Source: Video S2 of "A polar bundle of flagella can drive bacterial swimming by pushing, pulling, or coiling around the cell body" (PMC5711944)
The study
The authors fluorescently stain the flagella of the soil bacterium Pseudomonas putida, which carries a tuft of several helical flagella at one cell pole, and use high-speed imaging to examine how the flagella are arranged while cells swim and turn.

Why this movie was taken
It is one of a set of example recordings of swimming cells. The strain is P. putida KT2440 FliC S267C, whose flagellin carries an added cysteine so that Alexa 488 C5-maleimide dye binds the filaments; in most cases the cell body is also slightly stained, to a degree that varies from cell to cell. Single-panel, greyscale wide-field fluorescence, 250 by 240 pixels, cropped from a larger field, recorded close to the microscope cover slip. Cells can enter or leave the focal plane, and others may be in view. No clock or scale bar is visible in the two frames checked; this movie's frame rate is not stated. The file has 900 frames.

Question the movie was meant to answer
Where are the flagella relative to the cell body and the direction of travel as a cell swims, and what path does it follow near the cover slip?

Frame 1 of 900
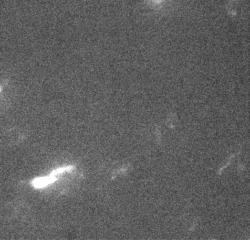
Pseudomonas putida swims with a tuft of helical flagella anchored at one pole, each filament turned at its base by a rotary motor driven by ion flow across the inner membrane. When the motors turn together, the filaments bundle into a single screw, and the cell body counter-rotates to balance the torque. In polarly flagellated bacteria generally, reversing the motors can switch the tuft between pushing and pulling, and in some species the filaments can wrap around the body. Close to glass, body and bundle roll in opposite directions against the surface, and the resulting drag bends the path into an arc whose sense depends on swimming mode. The movie asks which arrangement a cell uses and what track results.

Here the maleimide dye on the FliC cysteines shows one strongly labelled cell in focus. Its tuft probably extends from one pole as the narrower, slightly wavy strand, gathered rather than splayed, while the thicker, saturated part is probably the stained body. That glare could hide filaments lying along the body. A faint, wavy filament without an obvious body is perhaps a shed flagellum or the tuft of a poorly stained cell; hazier patches are probably out-of-focus cells. One frame cannot show whether the tuft is pushing or pulling, or whether the cell is moving.

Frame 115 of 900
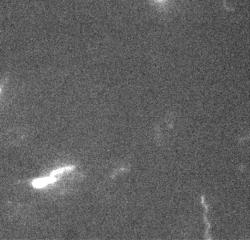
A second cell is probably swimming into view. A wavy, FliC-labelled strand enters below and to the right of the bright cell and advances tip-first at a nearly steady pace, with more of its length showing each time. Its slender, undulating shape suggests a tight flagellar bundle turned by coordinated motors. No stained body is visible yet, so its flagella could be pulling from ahead, or wrapped around a poorly labelled body at the front.

The faint filament seen earlier travels up and to the right, dims and partly leaves view. Its sustained travel weakens the idea of a shed flagellum and favours the tuft of a poorly stained cell. The two paths diverge, so shared fluid drift alone cannot explain both.

The bright cell keeps its position, orientation and body-tuft arrangement, so it is probably stuck to the glass. It cannot answer the swimming question, and its motors' state cannot be judged.

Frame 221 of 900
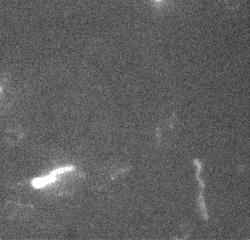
The second cell is probably swimming in pull mode, its rotating tuft screwing through the fluid ahead and towing the body behind. Its trailing end has now come into view. The leading half is a narrow, wavy FliC-labelled strand, while the rear half is broader and smoother, as expected for a faintly stained body. This revises the earlier note that no body could be seen and makes wrapped flagella less likely, although a defocused stretch of tuft could also look broad. The filaments stay gathered while the waves and the hooked tip change shape between frames, consistent with motors turning a coordinated helical bundle, but the sense of rotation cannot be read.

The cell advances at a nearly steady pace without stopping or reversing, so a motor switch is unlikely here. Its path leans slightly left of its heading, too little yet to establish an arc. The faint filament has left view; the bright cell stays fixed, so this motion is not bulk drift of the field.

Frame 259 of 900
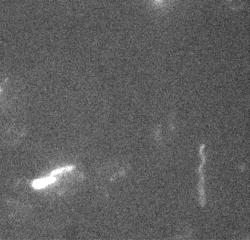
The second cell keeps swimming in what is probably pull mode and is now turning gradually to its right. Over this interval its body and tuft swing together, by roughly ten degrees, from leaning left to nearly in line with the direction of travel. The narrow, FliC-labelled tuft stays ahead and the broader stained body follows at a steady pace, so the turn comes without the stop or reversal that a motor switch would be expected to produce.

A smooth turn like this fits drag from the glass on a rotating tuft and counter-rotating body, though rotational diffusion or a wobbling tuft could also turn the cell this little. The bends along the tuft keep changing while the filaments stay gathered, which supports a bundle turning as one helix. The rear pole also sways slightly from side to side, probably from body counter-rotation. The earlier leftward lean was therefore not the start of a sustained left-hand arc. The bright cell remains stuck.

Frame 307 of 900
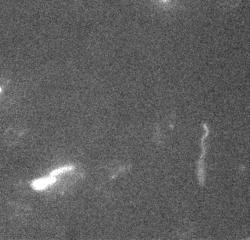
The second cell keeps pulling itself forward tuft-first, and its body is probably wobbling as it counter-rotates against the turning flagellar bundle. The broad body leans one way, then the other, then comes back nearly upright, often meeting the tuft at an angle. That kink fits thrust acting slightly off the body's long axis through the flexible hooks that join filaments to motors. The sway repeats about every 14 frames, slowly enough to be followed through each swing, so it probably reports the body's true rotation rate, though not its sense.

The FliC-labelled filaments stay gathered ahead of the body, their bends changing throughout, while the cell gains about a third of its total length at a steady pace. The bends appear to travel from body to tip, the wrong way for a pulling helix, so the bundle probably turns too fast for this sampling and its apparent motion is a stroboscopic artefact. The narrow tuft joins the broader body at a clear step, strengthening the pull-mode reading and weakening the wrapped one.

The path is nearly straight, and the slight rightward lean at the end is no larger than the wobble. The earlier right turn therefore does not yet amount to a sustained arc.

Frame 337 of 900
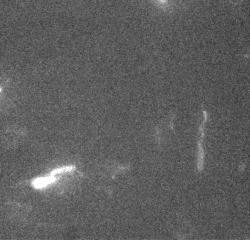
The second cell's flagellar motors are probably still turning its tuft as one coordinated bundle, which pulls the cell forward at about the same speed, by roughly a fifth of its total length. The FliC-labelled filaments stay gathered ahead of the broader body while their bends keep changing, with no splaying, pause or reversal that would suggest a motor switch.

The body's wobble is clearly periodic. Twice, about 14 frames apart, the rear pole swings left so that body and tuft form one smooth curve, then returns nearly upright, restoring the kink where the tuft joins. A regular swing of roughly seven degrees to either side fits a slightly off-axis body counter-rotating against the bundle better than random jostling. Each swing is followed through intermediate positions, so one swing probably equals one turn of the body.

The path remains almost straight, so any bending by drag at the glass is too weak to detect here, perhaps because the cell swims a little above it. The bright cell stays stuck.

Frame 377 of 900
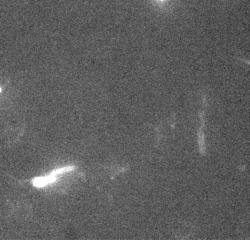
The second cell is still being pulled forward by its tuft, but it is probably tilting out of the focal plane, tuft first. The FliC-labelled filaments dim and blur from the leading tip backward, the tip losing about half its signal, while the body is hardly affected. The stuck cell stays sharp, so the focus has not drifted, and bleaching should not fade only the front this fast. Tilting away from the glass would fit the near-absence of an arc, although the frames cannot show which way the tuft points in depth.

The motors probably keep turning together: the cell gains a little over a quarter of its length at the same pace, with no stop, reversal or visible splaying. The fading tip would now hide loose filaments there, however. The body swings to and fro about three times at its earlier rhythm, as expected for an off-axis body counter-rotating against the bundle.

The tip of another labelled strand begins to show at the right edge.

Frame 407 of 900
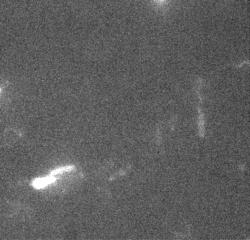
The second cell's tuft keeps pulling at about the same pace, moving the cell forward by a little over a quarter of its total length, so its motors have probably not switched. The leading filaments remain dim and fuzzy but traceable, and now the body begins to follow, losing about a fifth of its signal by the end. The rear is probably leaving the focal plane after the tuft, so the cell is changing height rather than only tipping. The broadened tip could be a defocused helix or slightly loosened filaments, which cannot be separated here.

The rear pole swings left twice more, the second time bringing body and tuft into one smooth curve, and each time comes back nearly upright. This supports the recurring wobble of a counter-rotating body, while the path stays nearly straight.

At the right edge, the other FliC-labelled strand repeatedly changes tilt and bend, and its tip also gains ground into the field. It is probably another cell's tuft, flexed by turning motors and arriving tip-first, although its body is out of view and one short advance cannot exclude a stuck cell.

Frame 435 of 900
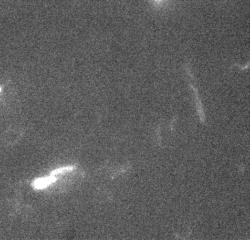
The second cell is now turning to its left while its tuft, probably still in pull mode, tows it forward at the earlier pace. The FliC-labelled tuft leans further left through the interval, and the whole cell swings by a little over ten degrees as it advances about a quarter of its length. The tuft leads the turn, while the rear pole has hardly moved sideways. No stop, reversal or clear splaying accompanies it, so a motor switch is unlikely, though the dim tip could hide a loosened filament.

The body's wobble rides on this turn: body and tuft come nearly into line, kink again as the body returns almost upright, then realign. The tuft's lean outlasts that swing, so it is probably a real change of heading. Because it opposes the earlier right turn, rotational diffusion or off-axis thrust now seems at least as likely as steady drag from the glass. A longer track is needed to establish an arc.

The strand at the right edge keeps flexing but shows almost no net advance here. A slow swimmer or a tethered cell with turning motors would both fit.

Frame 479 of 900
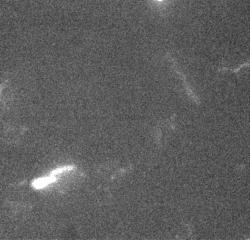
The second cell is still being pulled tuft-first and keeps turning left, its heading swinging by roughly another 15 degrees while it advances about a third of its length. Body and tuft both end up leaning further left, so this is more than wobble, which continues as the rear body kinks against the tuft and then realigns. The turn came without a stop, reversal or clear splaying, so a motor switch remains unlikely. Its persistence makes steady drag from the glass more plausible than before, but off-axis thrust or rotational diffusion still fits.

The FliC-labelled tuft dims by about a fifth more while the body nearly holds its signal and the stuck cell stays sharp, so the swimmer probably stays out of best focus, with its front slightly further away.

The strand at the right edge now extends well into view, its leading end gaining ground despite back-and-forth flexing. This favours another cell swimming in tuft-first over a tethered one. It moves more slowly than the second cell, and its body is still unseen.

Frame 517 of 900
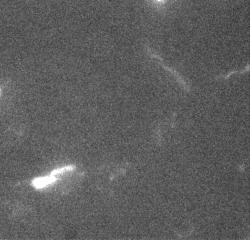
The second cell is still towed by its flagellar tuft and keeps bending its path to the left: its heading swings by a little over ten degrees while it advances about a quarter of its length. The tuft moves further sideways than the rear pole, so the front again leads the turn. With three successive left swings, an arc from drag at the glass becomes more likely and purely random reorientation less so, though steady off-axis thrust remains possible. There is no stop, reversal or visible splaying to suggest a motor switch.

The body goes on wobbling at undiminished size: it kinks upright against the tuft near the start, near the middle and again near the end, about every 15 frames. Its counter-rotation is therefore continuing. The body dims by roughly a sixth while the tuft does not, so the rear is probably still drifting from focus.

The strand at the right edge alternates between a hooked and a straighter leading end, as an undersampled rotating helix could, while creeping inward and sideways. This supports a slow tuft-first swimmer, but its body remains out of view.

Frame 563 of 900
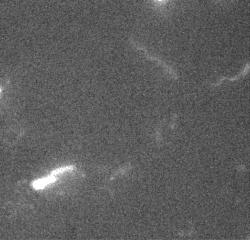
The second cell's tuft, probably still in pull mode, tows it forward by roughly a quarter of its length while its path keeps bending left, but its pace has dropped by about a fifth. Its heading swings only about another five degrees, close to the size of the wobble, yet in the same direction as before, so the change probably continues the turn. One sustained leftward bend now fits better than chance reorientation, and either drag from the glass or steady off-axis thrust could cause it. The cell is alternately bowed and nearly straight, as expected for a body counter-rotating against its bundle. It shows no pause, reversal or clear splaying that would suggest a motor switch.

At the right edge, the other strand's FliC-labelled filaments resolve into several bends, supporting a gathered helical bundle. Behind them a broader, brighter stretch comes in at the edge, probably the faintly stained body. The leading end hooks, fades and straightens, so it hides progress, but the arrival of the body behind the tuft strengthens the reading of a slow swimmer in pull mode.

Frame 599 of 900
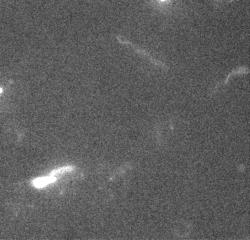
The second cell's tuft, probably still in pull mode, tows it forward by roughly a fifth to a quarter of its length while its path keeps bending left. The heading swings about another eight degrees, more than the net effect of wobble. The front again shifts sideways while the rear pole follows, making one continuous left-hand arc, which drag at the glass or steady off-axis thrust could produce. In Helicobacter pylori, another polar swimmer, pullers near glass circle counterclockwise and pushers clockwise (PMC7834020), so a left bend fits pull mode. The flagellar motors have probably not switched, because the cell neither stops nor backs up. The leading filaments also resolve again into a gathered, hooked tip by the end, which argues against lasting loosening.

At the right edge, the other cell keeps coming in behind its FliC-labelled tuft. Nearly all of its broader, faintly stained body is now in view, rocking rapidly between a steep and a shallow tilt as an off-axis body counter-rotating against its bundle should. The tuft's outer part fades and reappears, so its visible tip is a poor guide to the steady progress of the body.

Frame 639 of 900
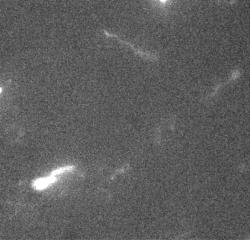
The cell at the right edge is a third swimmer, probably in pull mode, because its rear end has now come fully into view and moves inward behind the narrow FliC-labelled tuft. Its broader trailing part, probably the faintly stained body, swings repeatedly between nearly level and steeply tilted, while the bend where it meets the tuft creeps forward. Such repeated kinking fits a body counter-rotating against its helical bundle, as in the second cell. It travels somewhat more slowly, perhaps from weaker thrust or more drag, and its axis turns left by nearly ten degrees. By the end its body looks short and rounded, probably tilted in depth, and its tuft tip fades.

The second cell is still towed tuft-first by about a fifth of its length, turning roughly another five degrees left. Its leading filaments remain gathered and brighten, so the tuft is probably coming back toward the focal plane. Without a stop or reversal a motor switch remains unlikely.

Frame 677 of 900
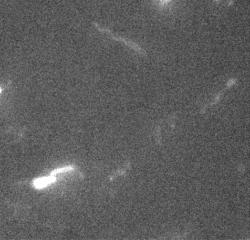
The second cell's tuft, probably still pulling, tows it forward by a little over a fifth of its length, but its left turn has paused. Its heading shows no net leftward change beyond the wobble, so the bend is less continuous than the earlier arc reading implied. A constant drag effect at the glass should have kept turning it; a change in height or thrust direction, or rotational diffusion, could explain the pause. Midway the FliC-labelled tuft resolves into several regular bends, good evidence that its filaments still form one helical bundle.

The third cell keeps swimming tuft-first at roughly two-thirds of that speed. Its stained body lengthens and then looks short and bright again, a recurrence that fits an off-axis body counter-rotating and periodically tilting in depth. Its tuft hooks, then straightens and shows more length by the end, so the tip's larger advance overstates true progress. Neither swimmer stops or reverses, so motor switching remains unlikely.

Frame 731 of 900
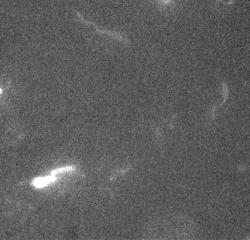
The third cell is turning left as it swims. Its FliC-labelled tuft stays ahead while the overall axis rotates by about 15 degrees, and its rear pole gains roughly a sixth of its length, a little slower than before but still mainly forward. The tuft remains one gathered, wavy strand, so its motors have probably not desynchronised. Its body ends nearly upright with a sharp kink against the tuft. That kink appears abruptly at the end, so it is probably one extreme of the wobble, added to the smaller true turn. Drag at the glass, off-axis thrust or a tilt in depth could explain the turn.

The second cell's tuft, probably still in pull mode, tows it forward by a little over a quarter of its length at roughly the preceding speed. Body and tuft kink by the end, but the overall heading has not changed, so the left turn remains paused. This weakens the idea of constant drag-driven circling for this cell. It does not stop or reverse.

A broad, hazy glow spreads in from the lower edge, probably a cell far from the focal plane.

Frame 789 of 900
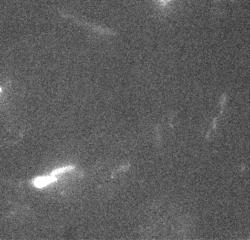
The third cell keeps moving forward, probably still pulled by its FliC-labelled tuft: its rear pole advances by roughly a fifth of its length, about as fast as before. The sharp kink between body and tuft relaxes almost at once, as expected for one phase of the body's wobble. Beneath that wobble the overall axis goes on turning left, by about five to eight degrees, more slowly than in the previous interval. The narrow tuft shows several changing bends but stays gathered, as expected for one rotating helical bundle.

The second cell also keeps travelling tuft-first, by a little over a quarter of its length, at nearly its preceding pace. Its axis swings left by about seven degrees, so a slight left turn has probably resumed. Together with the preceding pause, this intermittent turning favours changing height or off-axis thrust over constant wall drag. Its dim tip could still hide loosened filaments, but neither swimmer reverses.

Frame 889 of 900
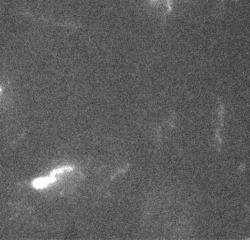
The second cell is probably still in pull mode, but it is swimming out of the focal plane. Its body loses about half its signal and its FliC-labelled tuft fades almost to background while the stuck cell stays sharp. It covers a little over half its length in this longer interval, so its speed is roughly unchanged, and its heading swings another nine degrees or so left.

The third cell slows to about half its previous pace, its rear pole gaining under a fifth of its length, while its narrow, gathered tuft leads round from diagonal to nearly upright, a left turn of about 18 degrees. Turning this much over so little distance tightens its curve. Two tuft-first swimmers bending the same way make drag at the glass more plausible again, with varying height perhaps explaining the differences between them. Neither cell reverses.

At the top edge, a kinked, flexing filament emerges beside a bright cell, probably part of its tuft; whether that cell is swimming or tethered is unclear.

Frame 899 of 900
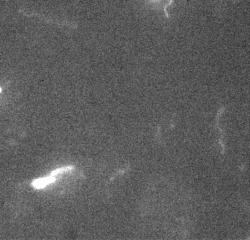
The second and third cells are probably still being towed tuft-first as the recording ends. The second cell edges forward by roughly a twentieth of its length, matching its earlier pace for so short an interval; it stays faint but traceable, so its fade has not clearly deepened.

The third cell's rear end also gains about a twentieth of its length. Its narrow FliC-labelled tuft flicks from side to side and back, as an undersampled rotating helix could, while the filaments stay gathered. Its slight final lean is no larger than this wobble, so no further turn is established.

At the top edge, the labelled filament keeps changing its kink while the bright cell's glow stays put. This favours a held cell whose motors still turn, though passive flexing remains possible.

Overall, the movie supports pull-mode swimming along left-bending paths, with a pause in the second cell's turn, probably from glass drag or off-axis thrust, and shows no motor switch.

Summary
P. putida swims by turning a polar tuft of helical flagella as one bundle while its body counter-rotates. The frame rate is unknown, so times are frame numbers. A faint strand, probably a poorly stained cell's tuft, left by about frame 155. The second cell entered by frame 115, and from frame 221 a broader body was seen trailing a narrow, wavy tuft. It swam nearly straight until about frame 407, wobbling, then turned left by roughly 75 degrees by frame 899, with a pause around frames 639–731. Its pace fell by about 30% between the intervals 337–479 and 677–899. Its tuft dimmed first, from about frame 337, and its body followed, while its projected length hardly changed, so it probably changed height with only a slight tilt. A third cell's tuft appeared at the edge by frame 377 and its body by frame 563. Fully visible by frame 639, it also moved tuft-first, more slowly, and turned left by roughly 50 degrees by frame 899. Neither reversed. A bright cell stayed stuck throughout.

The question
Mostly answered. Both clearly followed swimmers carried their flagella ahead of the body, in the direction of travel, so they probably swam in pull mode (second cell, frames 221–677; third cell, frames 639–899). The body was identified by its width and faint stain; its wobble could be followed, but the faster bundle rotation could not be resolved. The second cell's path was nearly straight, then bent left with a pause (frames 337, 479, 677 and 899); the third kept turning left. Left bending fits pull mode close to glass: in Helicobacter pylori, pullers circle counterclockwise and pushers clockwise (PMC7834020), and the pusher in this study's companion movie circles to the right. Height was not measured, however, and neither cell completed a circle. Pushing, wrapping and switching were not identified here.

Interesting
First, the second cell's body rotation slowed along with its swimming. One swing took about 14 frames until frame 479, about 16 until frame 639 and about 19–20 afterwards, while each swing carried the cell forward by about a tenth of its length throughout. That constant advance suggests that the whole bundle turned more slowly, perhaps because its motors lost driving force, for example through light damage, although extra drag near the glass could also slow both. I am fairly sure of the joint slowing, provided recorded images are evenly spaced, but not of its cause. Varying light dose while tracking depth would test this.

Second, the wobble kept its size, about seven degrees to either side, while the path went from straight to curved and the turn paused and resumed. Changes in off-axis thrust large enough to alter the wobble are therefore a less likely cause of the turning than changing height above the glass. I am fairly sure of the steady wobble, less of the inference. Imaging depth and path together would test it.

Third, the bends along the second cell's tuft seem to travel from body to tip, opposite to what pulling requires. The bundle probably turns too fast for the camera, so this apparent direction should not be read as the rotation sense. I am moderately sure; recording several times faster should reveal waves running from tip to body.

